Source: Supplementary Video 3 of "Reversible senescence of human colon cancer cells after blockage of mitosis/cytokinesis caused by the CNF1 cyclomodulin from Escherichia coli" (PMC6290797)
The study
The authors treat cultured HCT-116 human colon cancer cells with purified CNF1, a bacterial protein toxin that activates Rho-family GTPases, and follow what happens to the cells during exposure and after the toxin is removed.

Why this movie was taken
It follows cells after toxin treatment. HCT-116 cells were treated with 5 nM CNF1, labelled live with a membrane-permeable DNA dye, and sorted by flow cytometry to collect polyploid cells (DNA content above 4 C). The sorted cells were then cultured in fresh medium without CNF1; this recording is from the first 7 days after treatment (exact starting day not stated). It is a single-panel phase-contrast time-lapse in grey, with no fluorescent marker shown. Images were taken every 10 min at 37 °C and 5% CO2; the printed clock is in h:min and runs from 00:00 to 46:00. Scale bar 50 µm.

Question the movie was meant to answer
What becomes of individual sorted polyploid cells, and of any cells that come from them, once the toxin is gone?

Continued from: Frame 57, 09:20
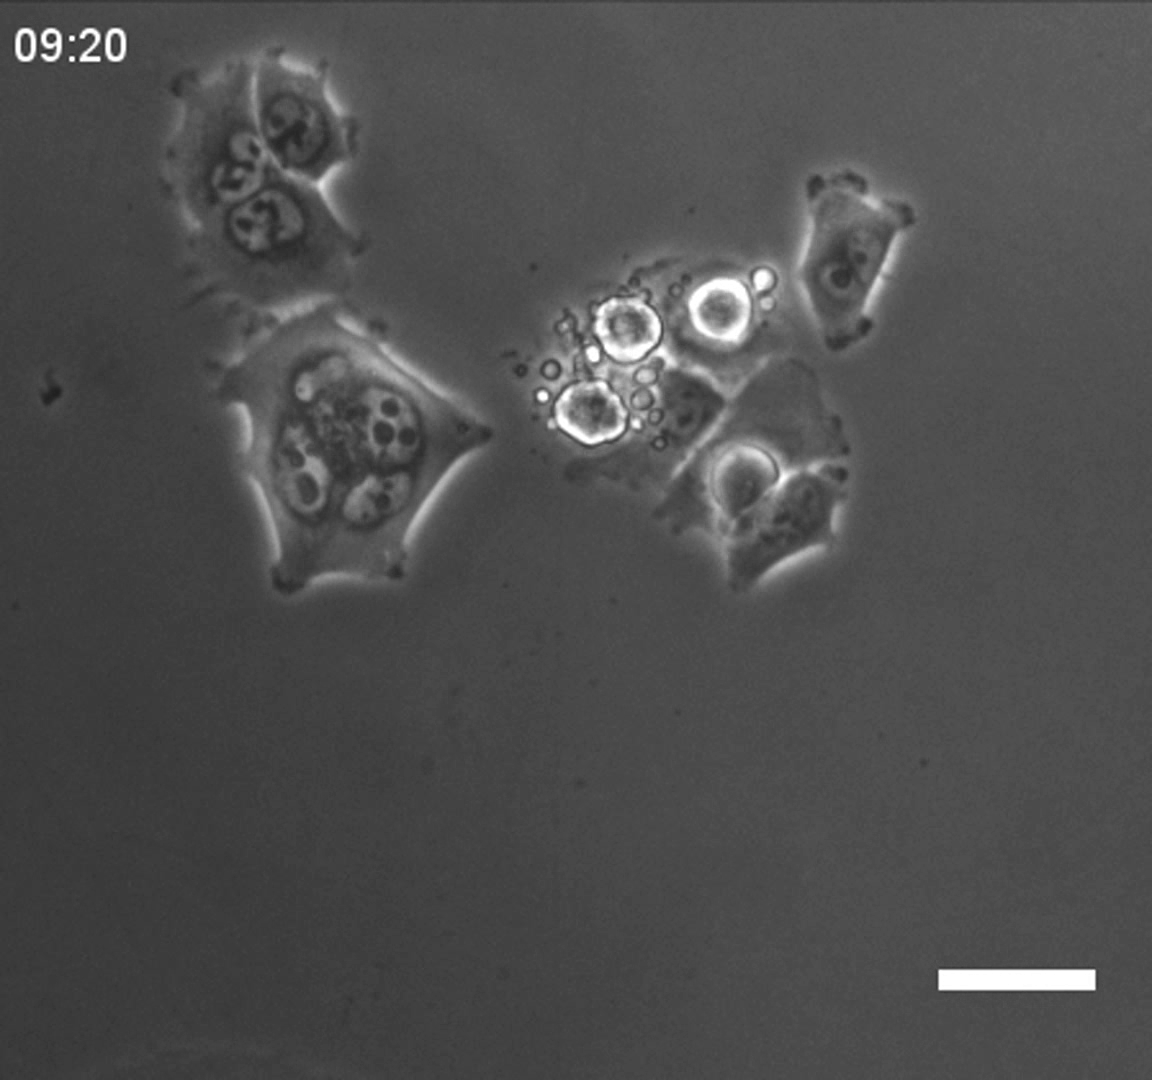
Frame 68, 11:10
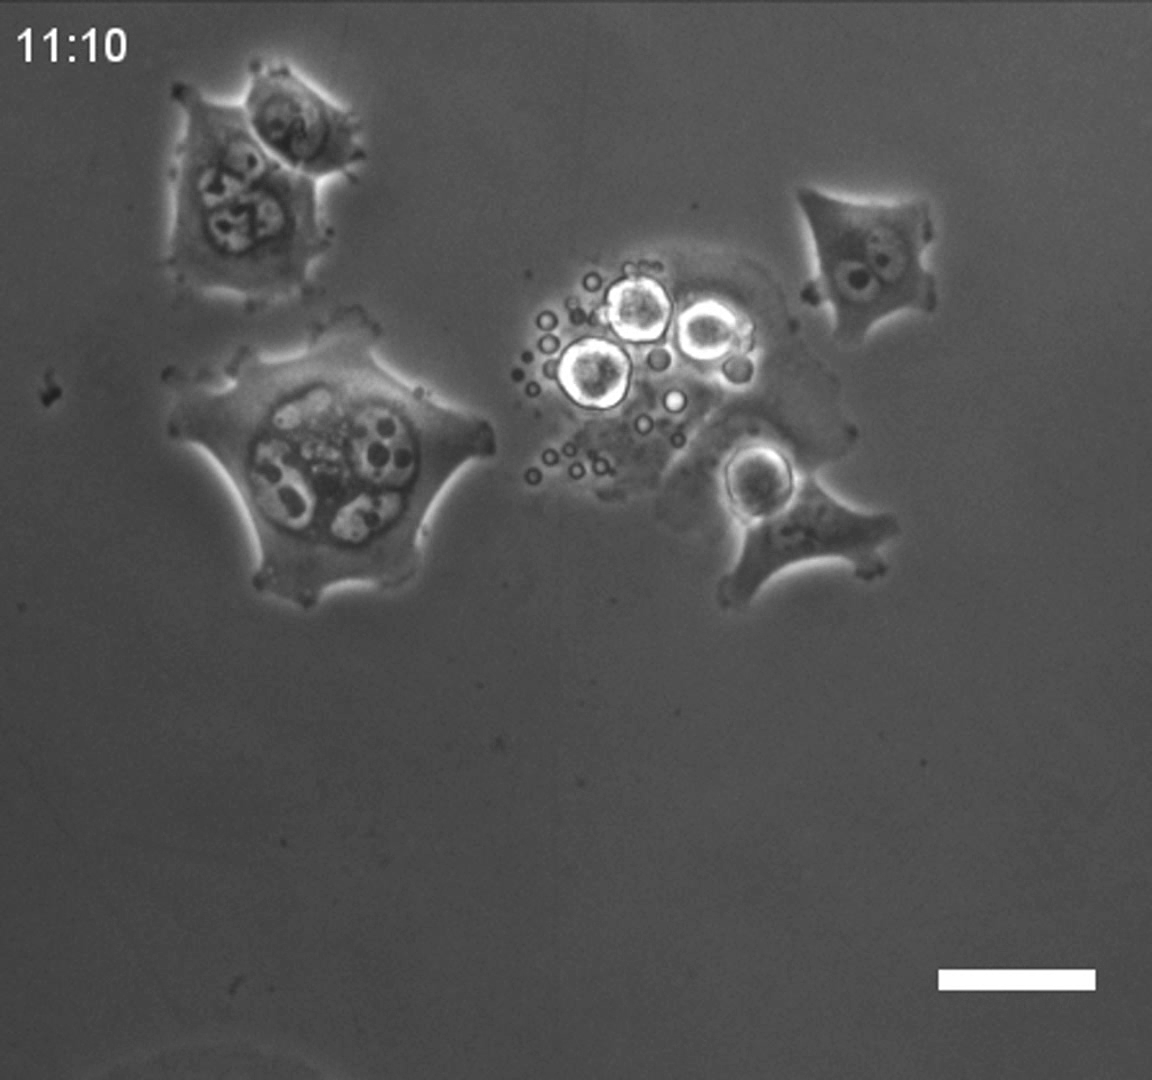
Two of the three offspring of the tripolar division now appear to share one cytoplasm, so the three-way split probably yields only two cells. The border I saw fading does not return. Instead, their nuclei draw together into a tight group of several profiles inside one continuous outline, while the third offspring keeps a sharp boundary. This favours furrow regression, or fusion through an unsevered bridge, over simple thinning; it would restore multinucleation and pool some of the missegregated chromosomes. The joined cell also pulls back from the giant by 10:20.

The giant remains in four-lobed interphase, extending a lamella near 10:00 and then tightening into concave edges between corners. The isolated small cell still shows two distinct nuclei, strengthening the failed-cytokinesis reading.

In the cluster, the two dead bodies stay compact among scattered vesicles. The still-round daughter of the 05:00 division keeps its beads and does not spread, although its interior looks smoother than theirs. Flat cells beside them lose contrast, through extreme thinning or perhaps loss of cytoplasm. The dome-shaped cell stays round, which weakens my late re-adhesion interpretation.

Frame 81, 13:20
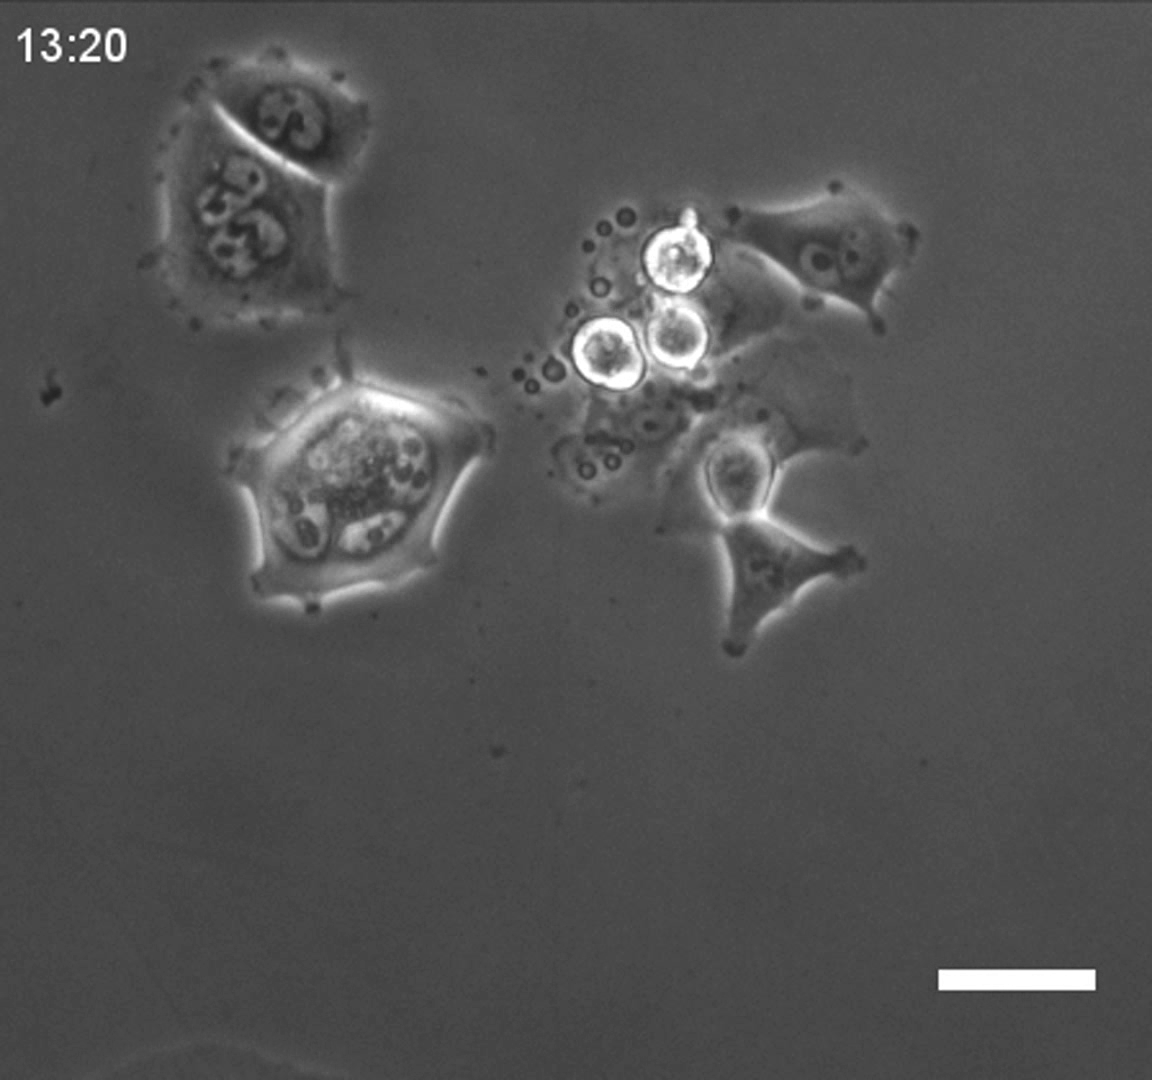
The multinucleate giant switches from spreading to contraction, its clearest shape change so far. It pushes a lamella against the joined offspring cell by 11:50, draws back briefly near 12:10, and touches it again until 13:00. It then withdraws within 10 min and by 13:20 has a thicker, brighter body. This actomyosin-driven withdrawal could be contact repulsion or the start of mitotic rounding. Separate nuclei with nucleoli remain visible, so mitosis is not yet shown.

The joined cell keeps its grouped nuclei in one outline, strengthening the furrow-regression or fusion reading. The third offspring spreads along a straight border with it and shows a lobed nuclear profile.

In the cluster, the two granular refractile bodies do not recover. The still-round daughter of the 05:00 division loses its large bead and keeps a smooth, even interior with only a small bleb, so it differs from them and its fate is open. The pale flat cells beside them darken again and one shows a nucleus with a nucleolus, favouring extreme thinning over loss of cytoplasm. The isolated binucleate cell extends toward them, so two nuclei do not prevent polarised migration.

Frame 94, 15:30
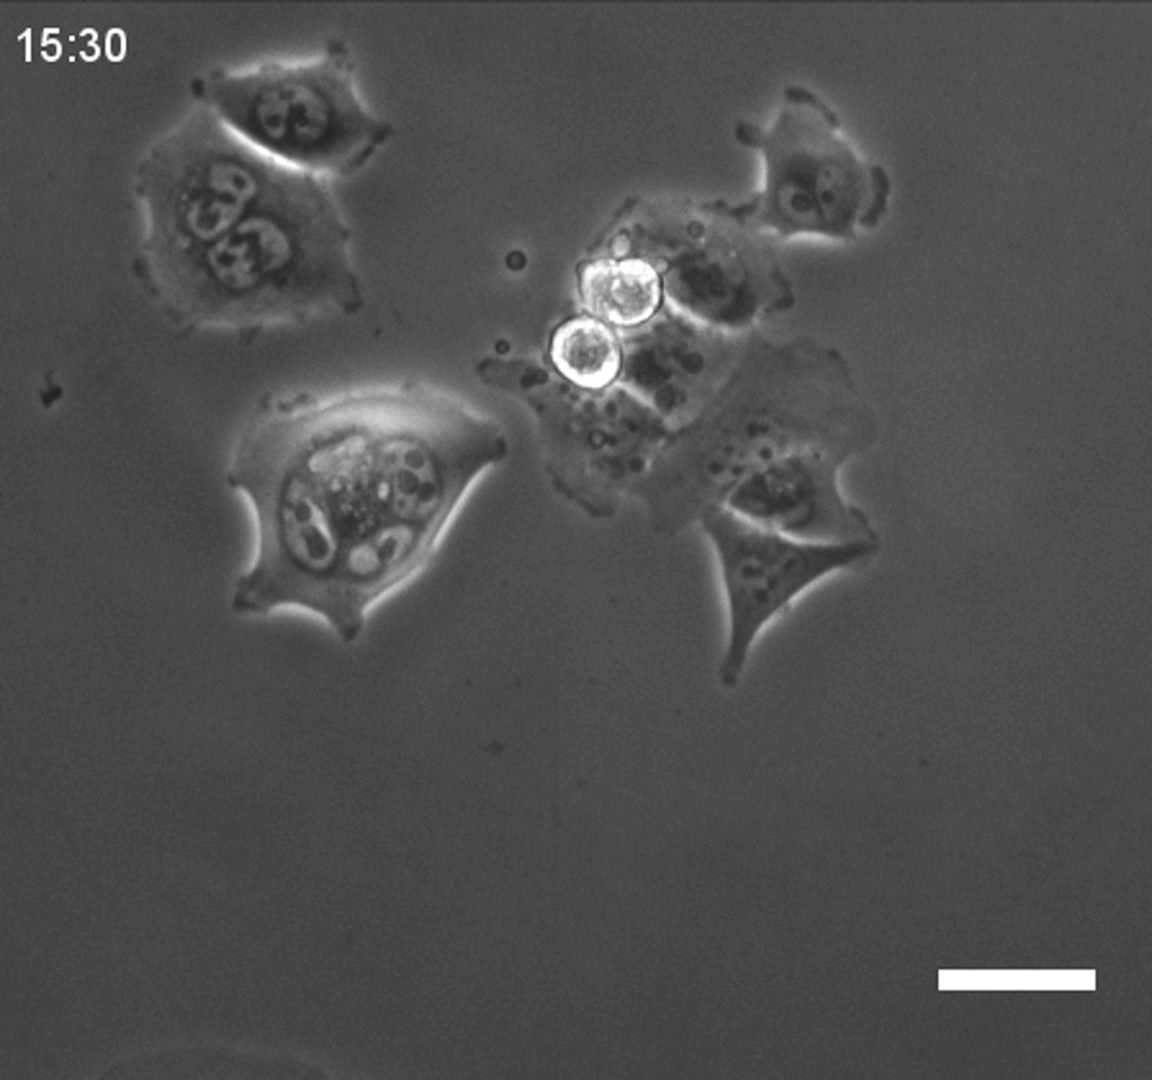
The still-round daughter of the 05:00 division is alive and re-adhering, some nine hours after it formed. This body, on the inner side of the trio, loses its refractile sphere between 14:00 and 14:20, and by 14:50 it is a dark, angular cell with straight borders against its neighbours. Membrane rupture could also abolish refractility, but a leaking corpse should not spread, so refractility and beading alone are weak proof of death here. The delay is far longer than its sister's, which could reflect damage or simply a poor foothold among neighbours. The other two bodies stay compact, and one becomes lumpier.

The dome-shaped cell also flattens, mostly between 14:00 and 14:50, exposing a dark nuclear region and restoring the late re-adhesion reading. The pale cells around the cluster put out ruffled edges, confirming that they are living and thinly spread.

The multinucleate giant re-extends its lamella and pointed corners with separate nuclei intact, so its contraction was not mitotic entry. The joined cell's nuclear profiles resolve into two lobed groups, consistent with two daughters' nuclei sharing one cytoplasm. The binucleate cell shortens its process toward the cluster and ruffles on its far side.

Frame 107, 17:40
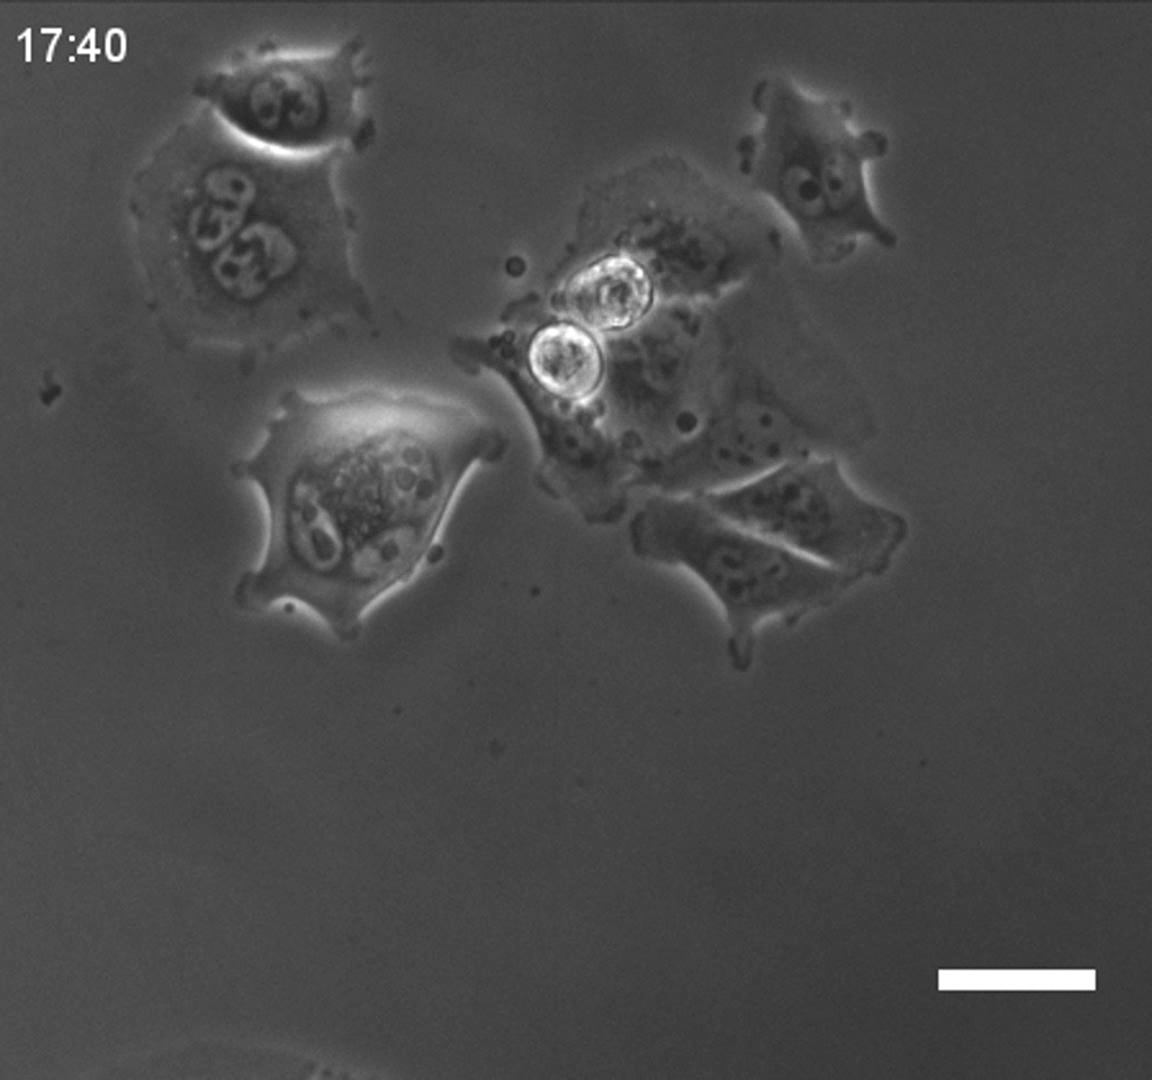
The system is in an interphase phase of spreading and migration: no cell rounds for mitosis or divides here, so the changes come from protrusion, contraction and contact between neighbours. The angular cell beside the refractile bodies spreads a thin, curved lamella, most evident from 16:10. This strengthens the reading that it is alive and re-adhering, since a corpse could not extend one. The two refractile bodies do not spread, and the upper stays lumpy, still favouring death.

The binucleate cell shortens sharply by 16:10, respreads against the cluster's upper flat cell by 16:40, then separates by 17:20 as that cell broadens its own lamella. This resembles contact inhibition of locomotion, in which Rac-driven protrusion gives way to Rho-driven retraction, although GTPase activity is not visible.

The daughters of the diamond-shaped cell spread side by side, each with a single interphase nucleus, so the binucleate parent has given two mononucleate cells. The joined offspring keeps its two nuclear groups in a wide, thin cytoplasm, and the giant remains multinucleate without mitotic rounding.

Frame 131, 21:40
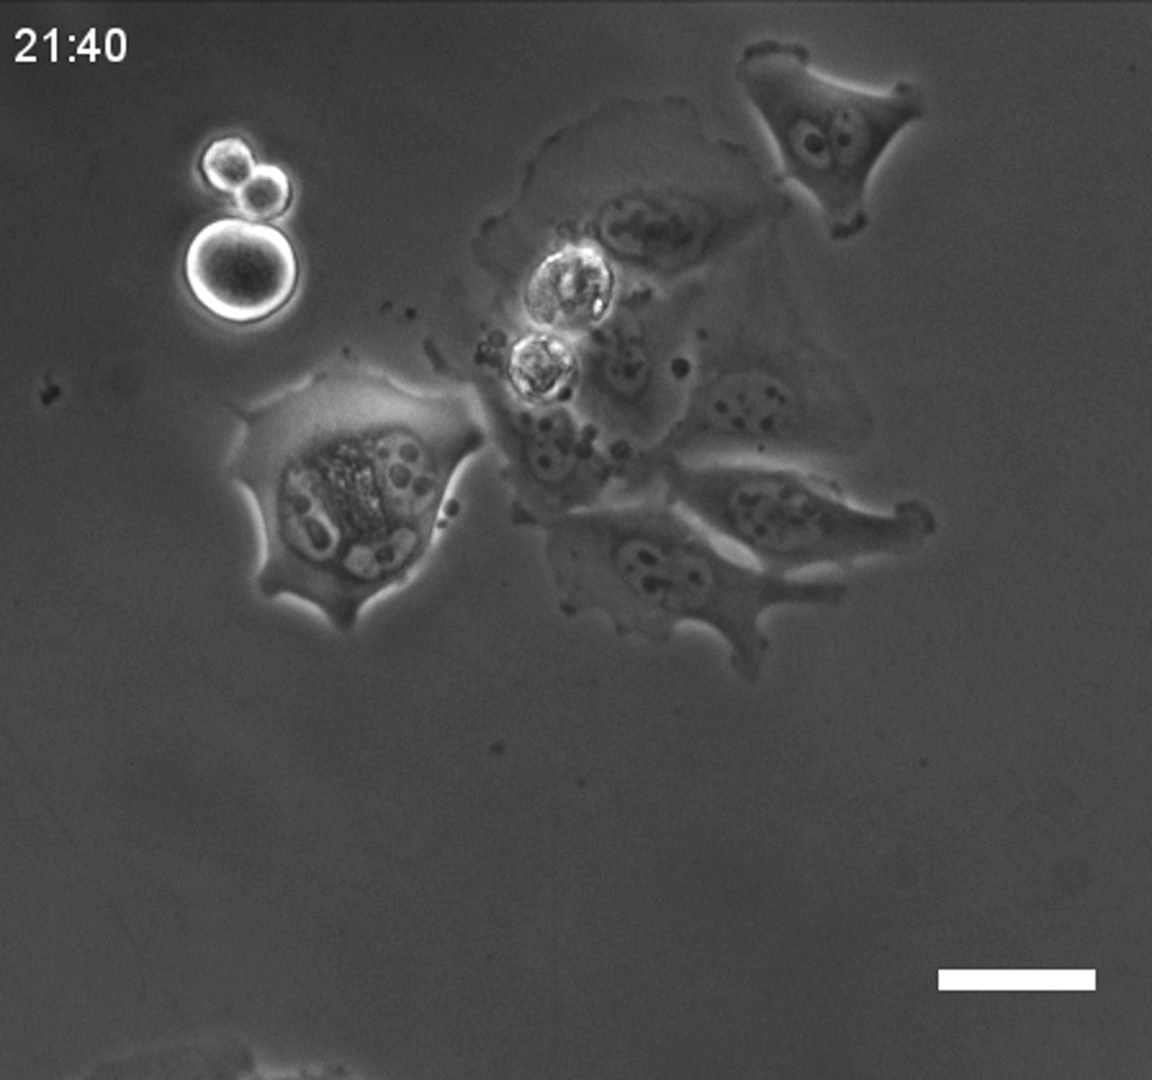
Both products of the tripolar division now re-enter mitosis, about 15 h after they formed, so neither multipolar inheritance nor renewed multinucleation has imposed a lasting arrest. The smaller, unjoined offspring is a smooth sphere by 21:00 and two similar-sized spheres, each about 16 µm wide, by 21:40, an apparently bipolar division; abscission and equal chromosome segregation are not resolved.

The joined cell still has nucleoli in both nuclear groups at 21:00 as it draws in its edges, then becomes one sphere about 35 µm across by 21:40. Rounding as a single body strongly supports the shared cytoplasm inferred earlier. Two nuclei in one cytoplasm share cyclin B–Cdk1, so they probably enter mitosis together, and extra centrosomes could again make the spindle multipolar.

The multinucleate giant stays in interphase. The lower refractile body shrinks and becomes lumpy by 19:40, favouring death, while the flat cell above spreads a broad lamella.

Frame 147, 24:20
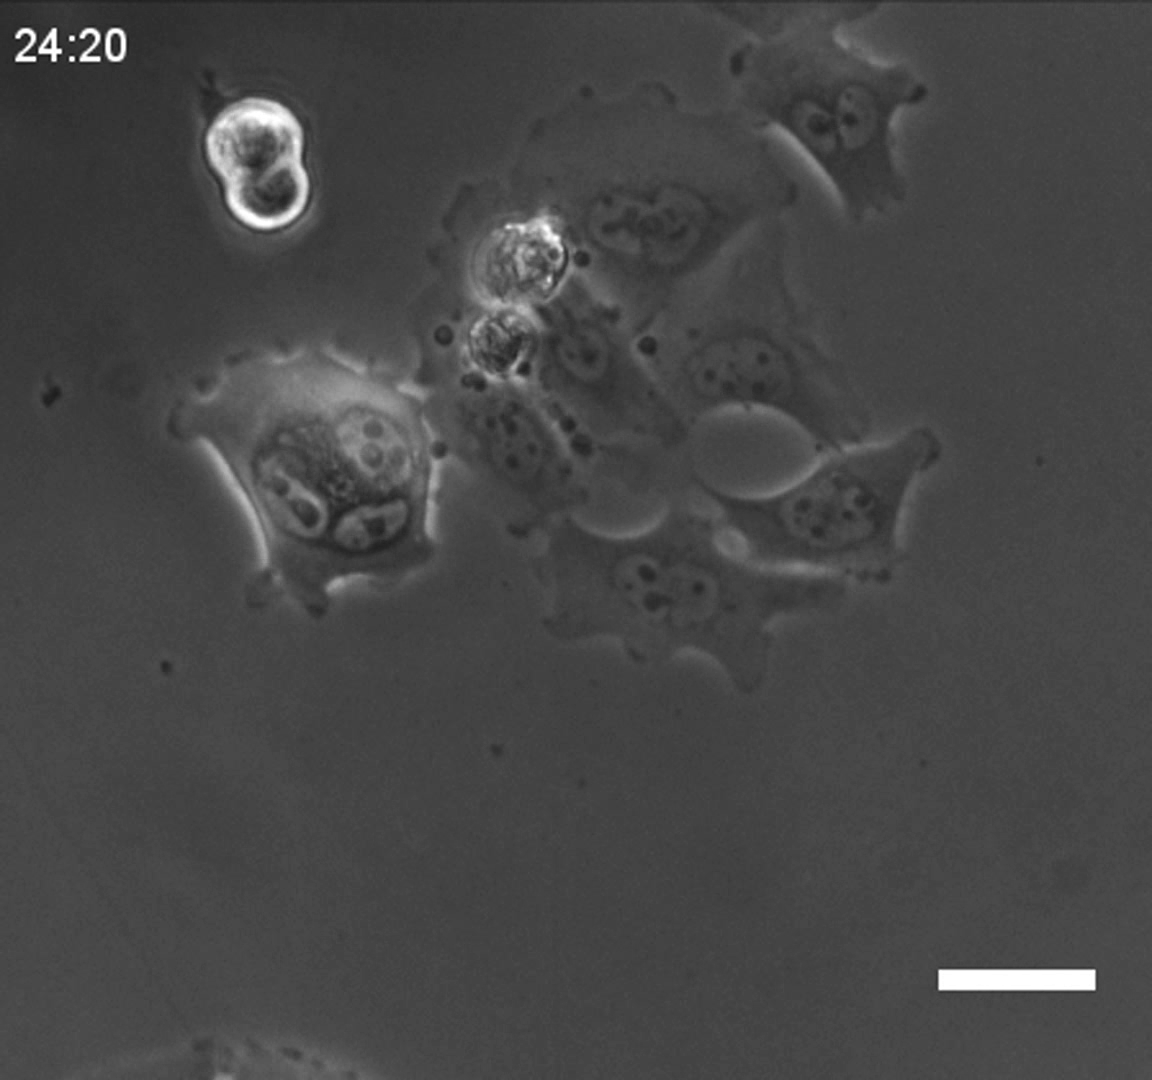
The joined cell cleaves, so a cell with two nuclear groups can complete mitosis and furrow again. It stays a smooth sphere until 22:30, then by 22:40 is a ragged, lobed mass, much as the first giant looked when it split in three. Three lobes can be made out between 22:50 and 23:20 while the smaller cell still sits apart beside them, which favours another multipolar attempt over overlap with that cell. By 24:20 only two large, touching bodies, about 27–30 µm across, are resolved, so two lobes may have rejoined or lie on top of each other.

The smaller cell's daughters lose the cleft between them from 22:00 to 22:30 and become one outline holding dark, uneven nuclear material. Furrow regression is likely, though close overlap is possible. This outline is gradually hidden behind the pair, probably respreading as the dark process beside it.

The giant stays multinucleate in interphase, ruffling against the cluster. The diamond-shaped cell's daughters draw apart from each other and from the pale cell above along smooth arcs, leaving an oval gap, consistent with actomyosin tension between remaining adhesions. The two refractile bodies do not recover.

